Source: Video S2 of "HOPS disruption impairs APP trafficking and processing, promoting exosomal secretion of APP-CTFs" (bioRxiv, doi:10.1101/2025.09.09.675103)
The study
The authors ask how the HOPS complex, which regulates fusion of lysosomes with late endosomes and other carriers, affects the trafficking and processing of amyloid precursor protein (APP) in HeLa cells and rat neurons.

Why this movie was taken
To compare APP-carrying compartments in dendrites with and without HOPS function. Live primary rat hippocampal neurons, day 8 in culture, express APP-HaloTag (cyan, JFX650 dye; the tag is at the C-terminus, so it labels full-length APP and its C-terminal fragments) and LAMP1-GFP (orange; late endosomes and lysosomes). Left: control (mCherry according to the paper). Right: ORF3a, a SARS-CoV-2 protein that binds the HOPS subunit VPS39 and blocks HOPS; its mCherry tag is not among the displayed channels. Top: part of a neuron, with one dendrite marked by a dashed line. Below: a 30 µm dendrite crop as three strips, APP and LAMP1 in inverted grey (dark is signal), then the colour merge. Spinning disk, one frame per second for 2 min, labelled 10x real time; no clock. Scale bar 10 µm.

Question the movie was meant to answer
Where are APP and LAMP1 relative to each other in dendrites, and how do the compartments carrying them behave over time, in each condition?

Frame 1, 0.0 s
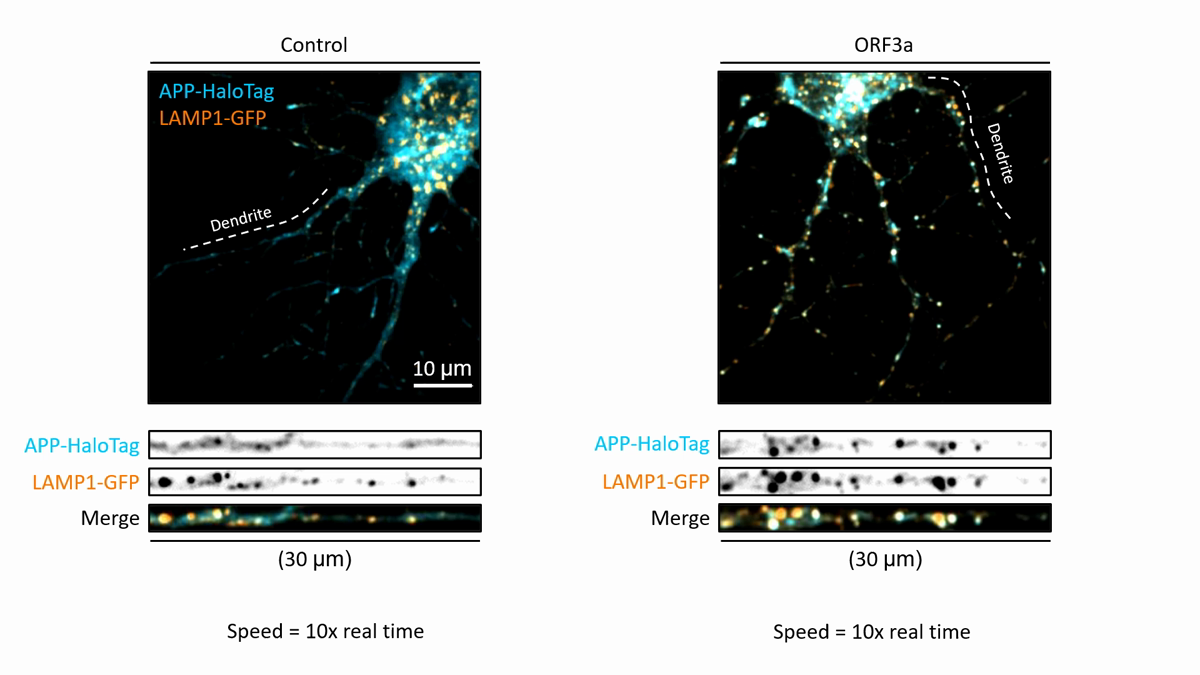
These dendrites carry APP, a transmembrane protein made in the soma, sorted through the Golgi, and sent to the surface and endosomes. Endocytosed APP and its membrane-bound C-terminal fragments normally travel on to late endosomes, and HOPS tethers these to lysosomes so that they fuse and hydrolases can degrade the cargo. ORF3a ties up VPS39, so the experiment asks where APP ends up when that fusion step is blocked, and whether its carriers still move.

In the control dendrite, APP runs along the shaft as a nearly continuous signal with a few denser patches, probably spread through plasma membrane, ER and small carriers too fine to resolve. LAMP1 sits in discrete late endosomes and lysosomes, and most, including the largest one in the strip, hold little APP above the shaft level; one or two coincide with an APP-dense patch. This fits APP fragments being cleared on arrival, though low delivery would look similar.

In the ORF3a dendrite, APP is instead concentrated in puncta that largely match LAMP1 compartments, with little shaft signal between them. APP is probably held in late endosomes that cannot complete fusion, but the tag cannot separate intact APP from fragments, and one frame says nothing yet about motility.

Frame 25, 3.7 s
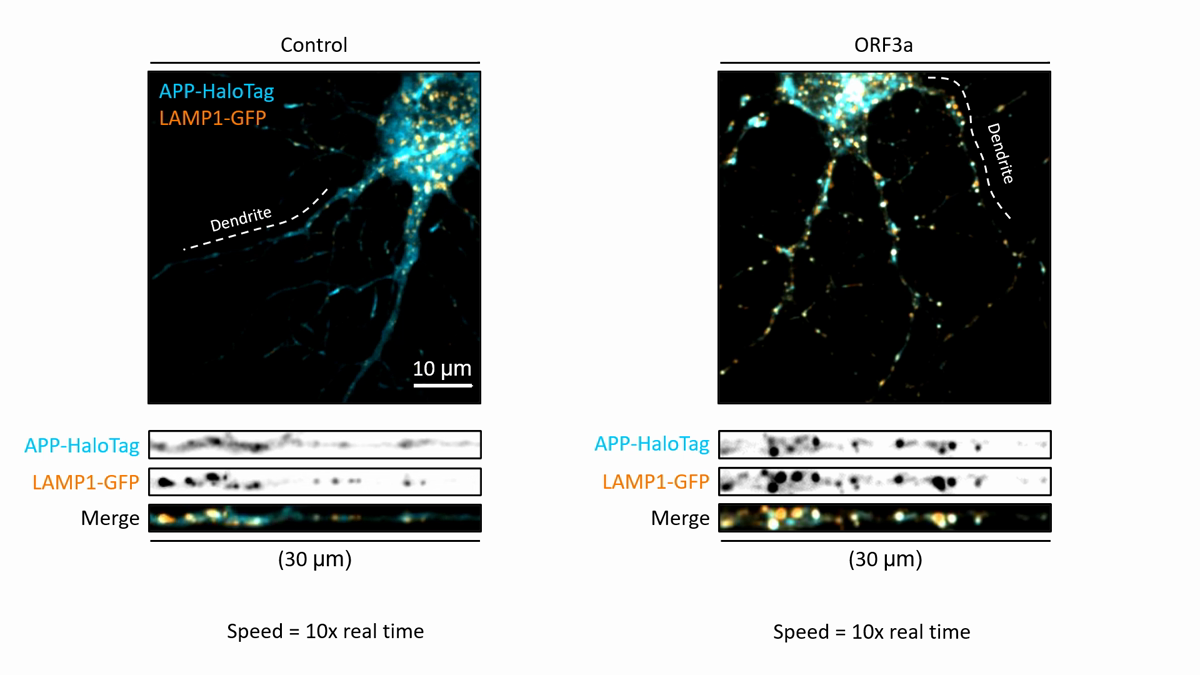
LAMP1 organelles in the control dendrite are being transported. A small punctum in the thin shaft moves about 2 µm toward the thicker, LAMP1-rich end, probably the soma side, and a medium-sized organelle leaves one proximal compartment and joins the next one about 3 µm nearer the soma. At one image per second this interval covers about 6 s of recording, because a labelled second holds about 2.2 recorded ones, so both move at several tenths of a micron per second. Such runs suggest dynein or kinesin on the mixed-polarity microtubules known from dendrites. The largest LAMP1 compartments mostly jostle in place. APP still fills the shaft. The APP-bearing LAMP1 punctum farther out creeps about half a micron toward the soma with its APP, so APP-containing endosomes can move too.

The ORF3a dendrite is a held still image here while the control plays, so its unchanged puncta say nothing about whether its APP-holding compartments move.

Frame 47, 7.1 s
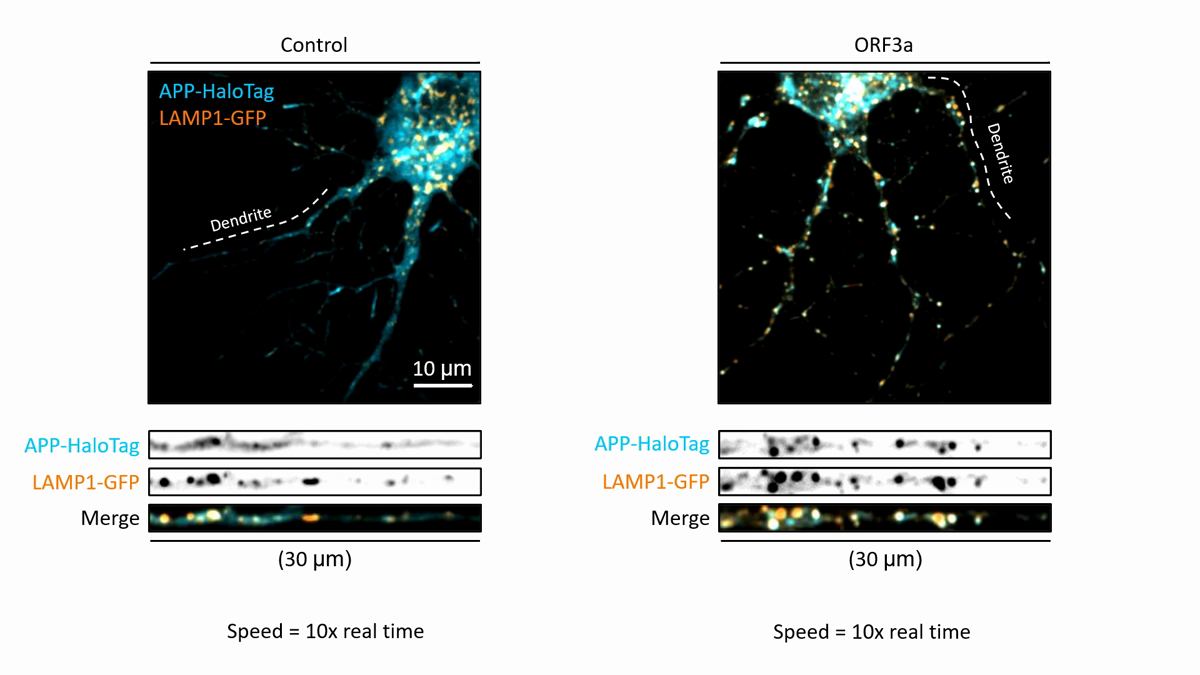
A LAMP1 organelle in the control dendrite makes a sustained run, so long-range transport is not limited to the small puncta. It emerges just distal to a large, APP-rich LAMP1 compartment and travels about 7 µm into the thinner shaft, probably away from the soma. It may have left that compartment or only passed it. It pauses about a second over the next APP-dense patch, catches up with a smaller LAMP1 punctum and carries on with it. The average is about 1.5 µm/s in recording time, within the range of microtubule motors. Kinesin on plus-end-out microtubules is the simplest driver, but dynein carries late endosomes both ways in dendrites (PMC10035078). The runner holds little APP above shaft level, probably because it is a degradative lysosome, or simply never received much.

Farther out, the APP-bearing LAMP1 punctum drifts another 1.5 µm or so toward the soma, APP and LAMP1 together.

The ORF3a dendrite is still a held image, so it cannot yet be compared for motility.

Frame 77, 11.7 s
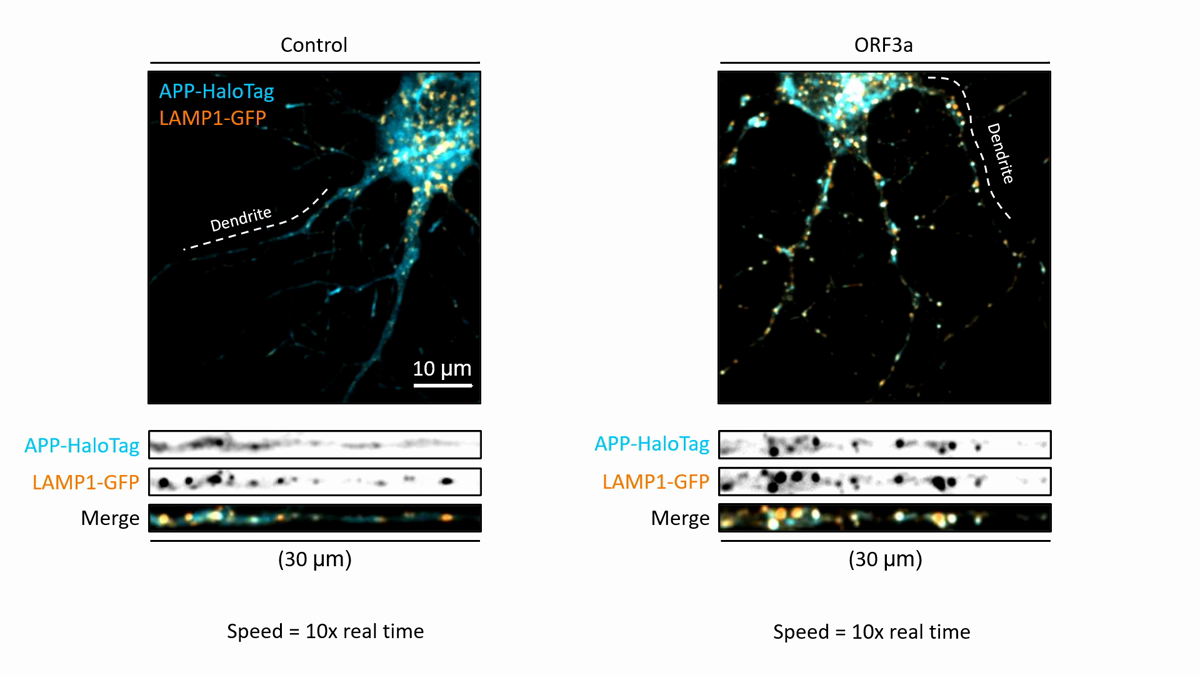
In the control dendrite, the LAMP1 organelle keeps running another 12 µm outward, probably away from the soma, in about 10 s of recording (1.2 µm/s). The runner and the smaller punctum it had caught up with separate again, so they were travelling in tandem. The smaller leads until it reaches a LAMP1 punctum with faint APP. The larger catches up, overlaps them for about a second and continues beyond, leaving puncta behind. That could be passing or brief contact, and fusion is not resolved. Stop-and-go movement of this kind is usual for motor-driven cargo, and crossing another organelle could slow it too. The runner shows no clear APP peak. The APP-bearing punctum keeps creeping toward the soma, by about 1 µm, with its APP. Another LAMP1 punctum probably moves several microns toward the soma.

The ORF3a dendrite is still a held image, so arrest there cannot be judged yet.

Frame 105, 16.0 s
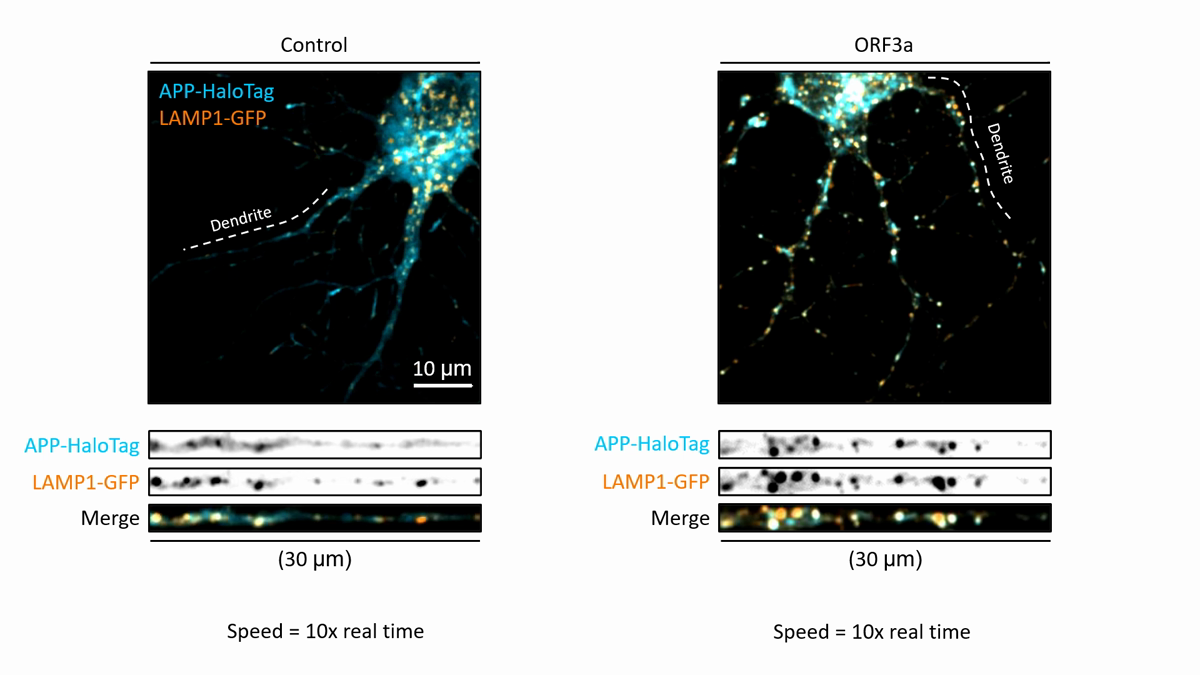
The leading lysosome in the control dendrite pauses and then reverses, so its transport is bidirectional. It halts near the thin end for a few seconds, backs up about 2.5 µm at about 0.5 µm/s, probably toward the soma, and stalls again. That suggests a shift in the balance between opposing motors, or a switch to an oppositely oriented microtubule.

A second, fairly large LAMP1 organelle emerges from a big proximal compartment, by fission or simply by leaving a cluster. It moves about 3 µm outward in 5 s, draws alongside a punctum on an APP-dense patch, and the two then appear as one. The APP peak then edges outward with the LAMP1 signal by about half a micron or more, which is more than a chance crossing would give and suggests docking. Contact between a lysosome and an APP-carrying endosome is where HOPS would tether and fuse membranes, but fusion is not resolved and APP there has not cleared.

The ORF3a dendrite remains a held image and offers no comparison.

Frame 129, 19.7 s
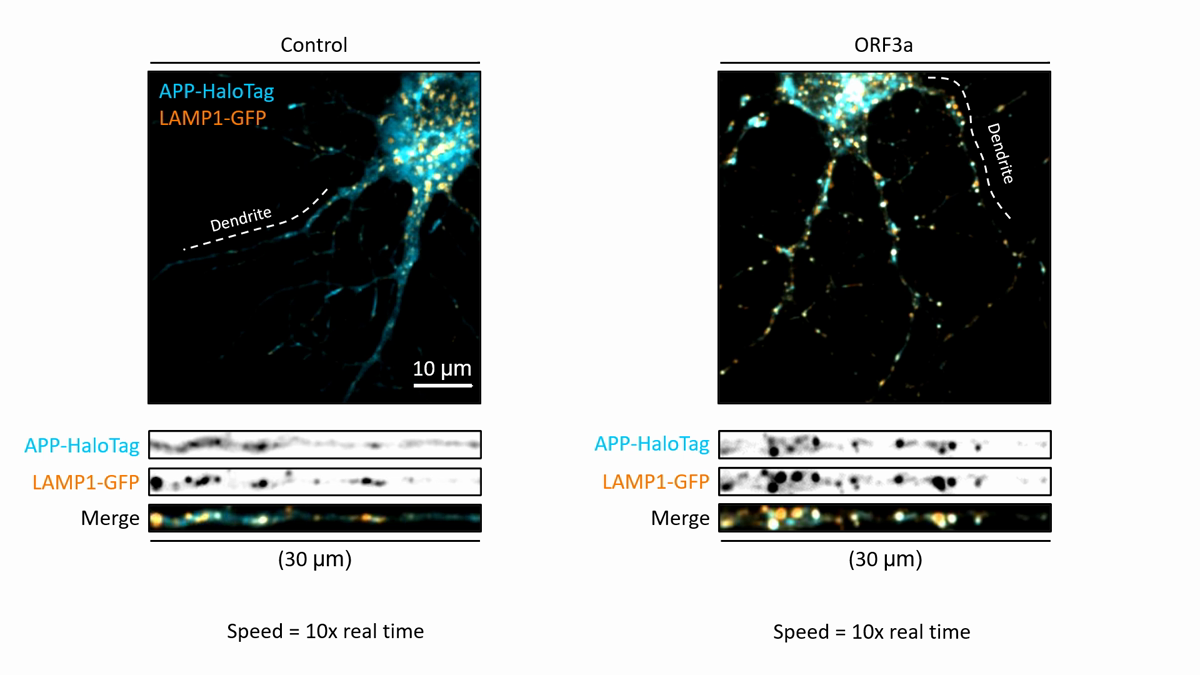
The lysosome that had stalled in the control dendrite turns around decisively. It first creeps about 1 µm outward, pauses, then runs roughly 6 µm back, probably toward the soma. At about 1.3 µm/s in recording time, this fits dynein taking over, or kinesin on an oppositely oriented microtubule. One or two faint LAMP1 puncta trail it, perhaps fragments or a stretched tail. It reaches the LAMP1 punctum with faint APP, probably the one it met on the way out, and seems to be passing it. That APP spot persists, so there is no sign of cargo clearance, though seconds may be too short for degradation.

Nearer the soma, the newly arrived LAMP1 organelle and the APP peak shift a little farther outward together, then the LAMP1 puncta on the patch separate and regroup. Docking without completed fusion would look like this, and so would crowding.

The ORF3a dendrite is still a held image.

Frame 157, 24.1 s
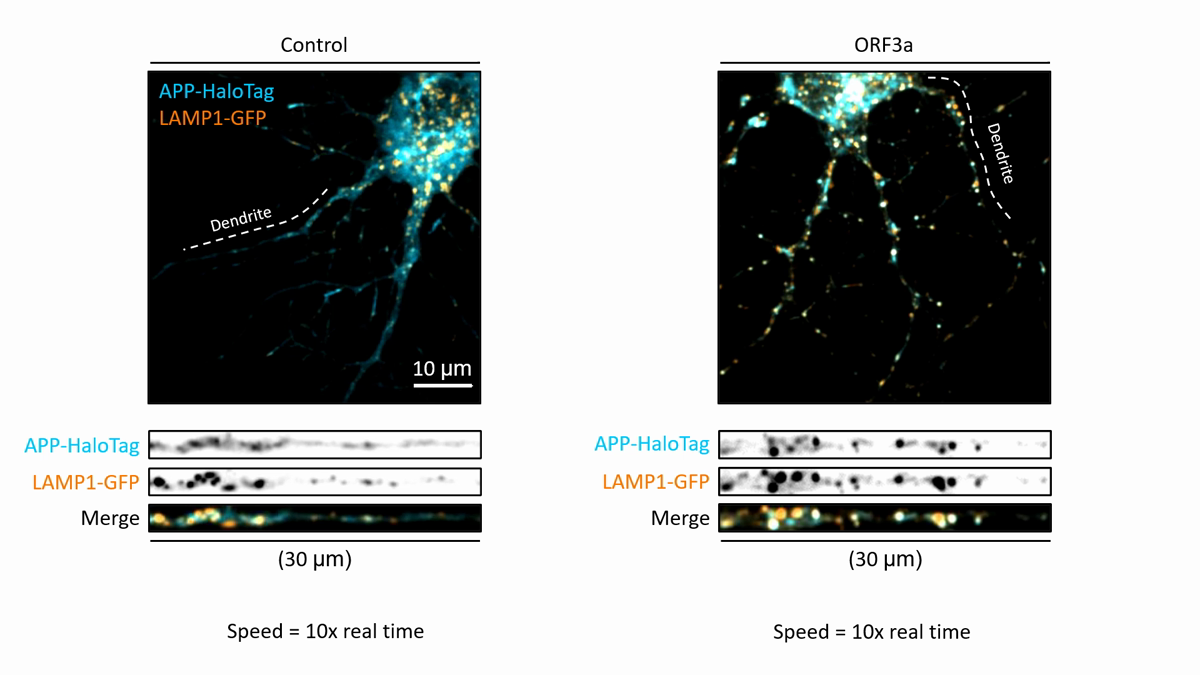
The control lysosome completes a long return run, which makes a sustained change of direction more likely than a short slip. It covers nearly 13 µm, probably toward the soma, at about 1.3 µm/s in recording time. Dynein is the simplest motor, though a kinesin on an oppositely oriented microtubule would also fit.

The lysosome leaves the APP-bearing punctum behind, so that meeting was a pass or a brief contact. It then overlaps the larger, APP-rich LAMP1 punctum and emerges on its soma side. The APP-rich punctum remains, so neither encounter shows stable fusion or measurable APP transfer; a kiss-and-run exchange too small to see remains possible.

APP has carriers of its own. A stretched APP signal with little LAMP1 enters from the thin end and moves about 5-6 µm in some 5 s, probably toward the soma, perhaps an early endosomal, recycling or secretory carrier.

Nearer the soma, another LAMP1 organelle leaves the proximal compartment and joins the cluster on the APP patch, which resolves into several puncta.

The ORF3a dendrite is still a held image.

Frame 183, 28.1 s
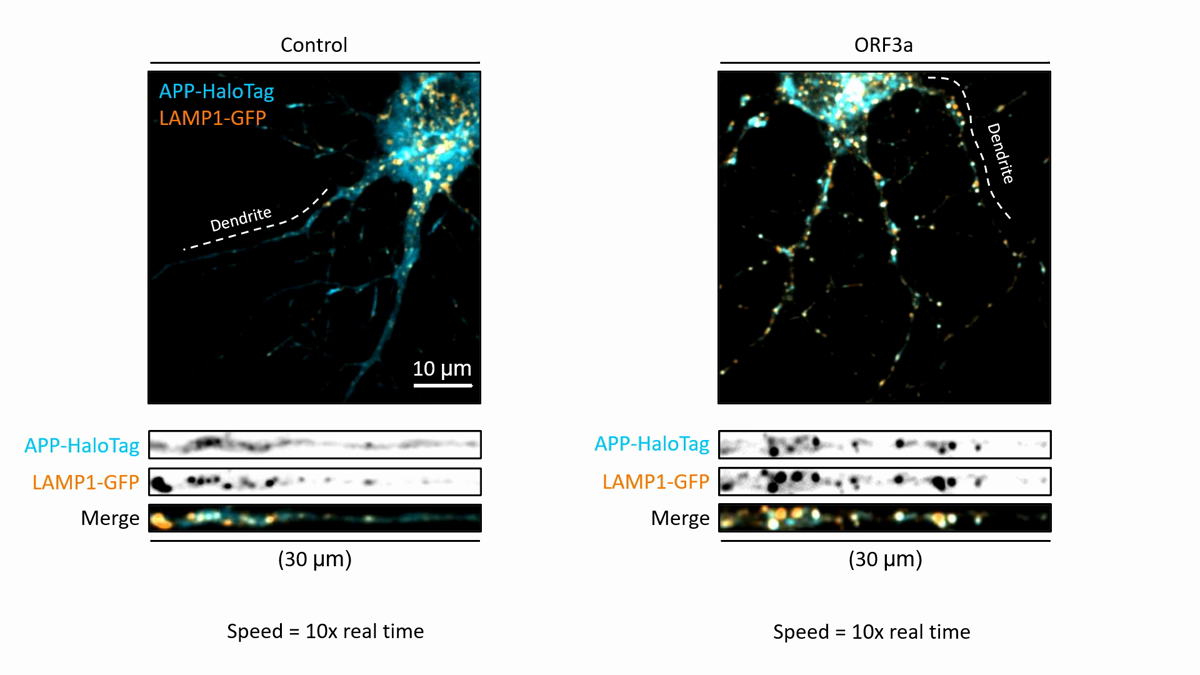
In the control dendrite, a LAMP1 organelle that is probably the returning lysosome completes its trip to the big proximal compartment. The lysosome slips into the cluster on the APP patch. About 3 s later in recording time, an organelle of similar size leaves the soma-facing side, crosses the gap and joins the proximal compartment, which becomes larger and elongated. Because it was lost in the crowd, it could instead be a cluster member setting off. Docking, clustering or the start of HOPS-mediated fusion would all look like this. APP stays on the patch, so the traveller took little with it.

Farther out, the bright LAMP1 punctum now lies about 1 µm distal to its APP-dense spot, with weaker LAMP1 left there. What I called one APP-rich LAMP1 punctum was therefore probably overlapping organelles, though one organelle may have divided or another passed through. In the thin shaft, a small LAMP1 punctum runs outward and leaves the imaged stretch, so outward and inward traffic share it.

The ORF3a dendrite is still a held image.

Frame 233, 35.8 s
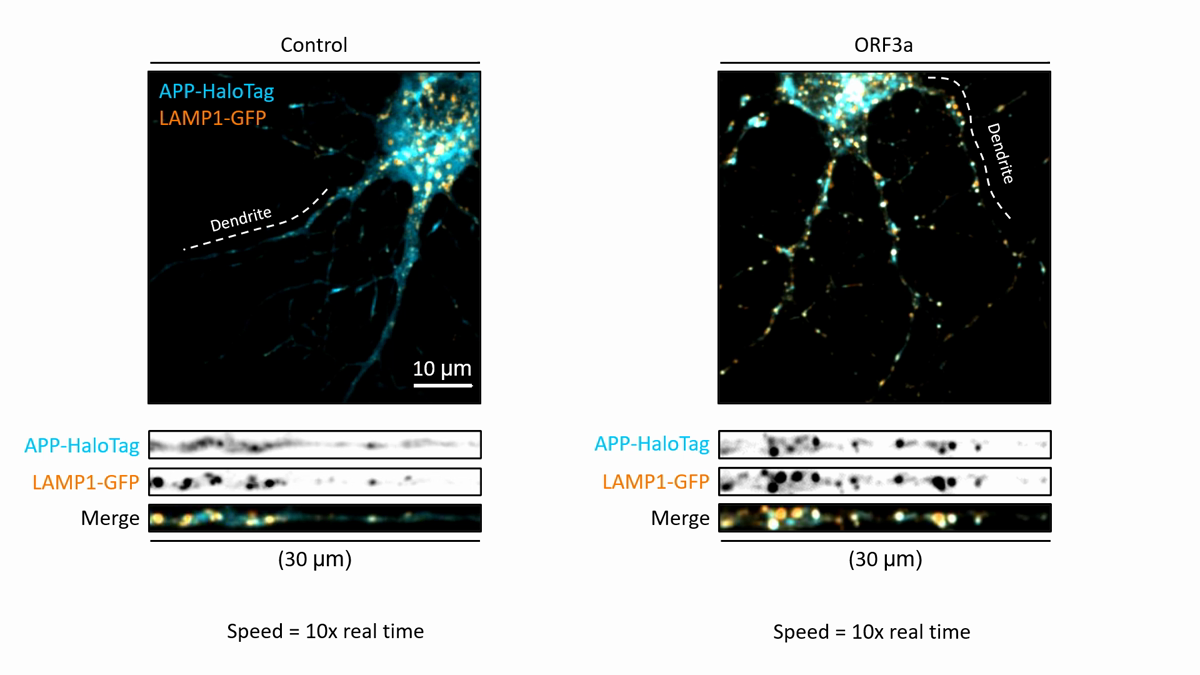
The enlarged proximal LAMP1 compartment in the control dendrite resolves into separate organelles, so the arrival I described did not lead to stable fusion. It stretches into a short chain, then leaves a round organelle near the soma-facing end and another about 2 µm outward, beside the APP patch. Loose clustering is the simpler reading, although brief docking or fission after fusion remains possible.

Farther out, the bright LAMP1 punctum sends a faint extension or companion about 1-2 µm outward. This is soon drawn back or lost, and the organelles there regroup next to the APP-dense spot. A small LAMP1 punctum also enters from the thin end and moves steadily about 6 µm inward in 8 s, probably toward the soma, at 0.7-0.8 µm/s. APP in the proximal patch becomes less concentrated, but carriers spreading out or shifting focus could explain this as well as degradation.

The ORF3a dendrite is still a held image, so it gives no comparison.

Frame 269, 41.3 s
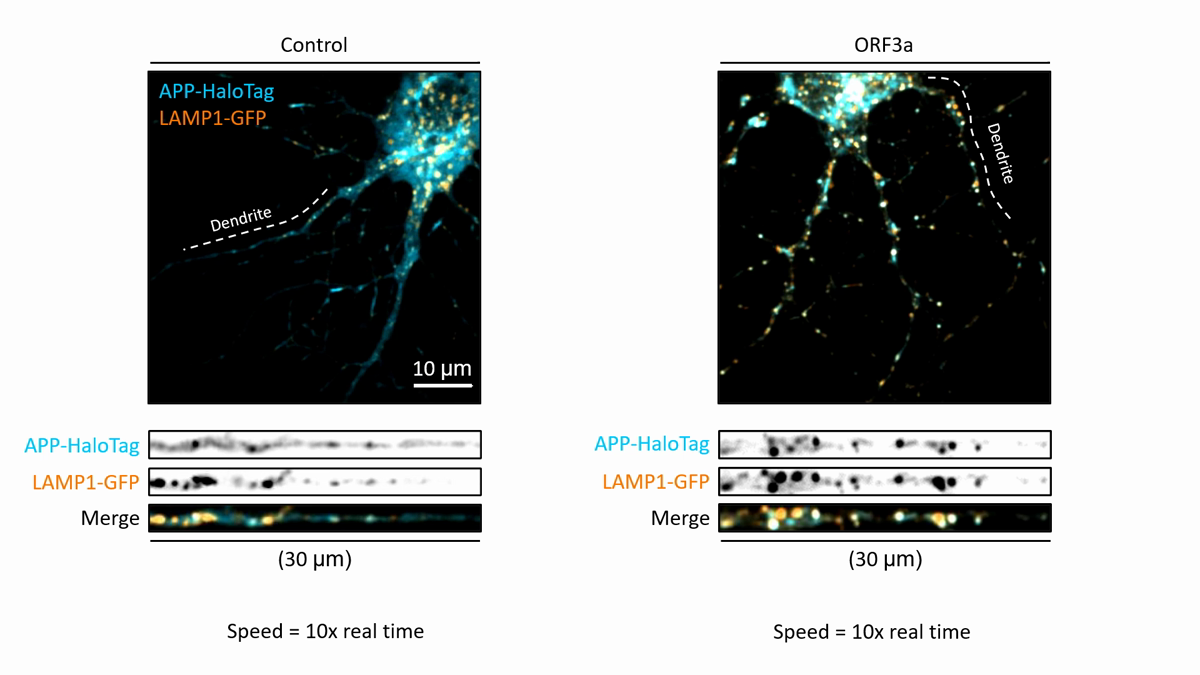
In the control dendrite, a LAMP1 organelle leaves the proximal compartment and meets an APP-rich carrier, the kind of encounter that could precede HOPS-mediated fusion. The proximal compartment first stretches, then an organelle moves about 4 µm outward in two steps with a pause between. Meanwhile a compact APP peak with some LAMP1 edges about 1 µm outward, reverses and moves about 3 µm toward the soma at roughly 0.4 µm/s. The two coincide briefly, but APP then lies at the soma-facing end of an elongated LAMP1 structure. Passing or side-by-side docking is therefore likelier than completed mixing, and APP shows no clear loss. This compact peak also suggests that the earlier thinning of the APP patch was rearrangement rather than degradation.

Farther out, the inward-moving LAMP1 punctum reaches the near-stationary APP-bearing one and is lost in its signal. A different punctum leaves the inner cluster and runs about 4-5 µm outward, where it overlaps a small APP spot.

The ORF3a dendrite is still a held image.

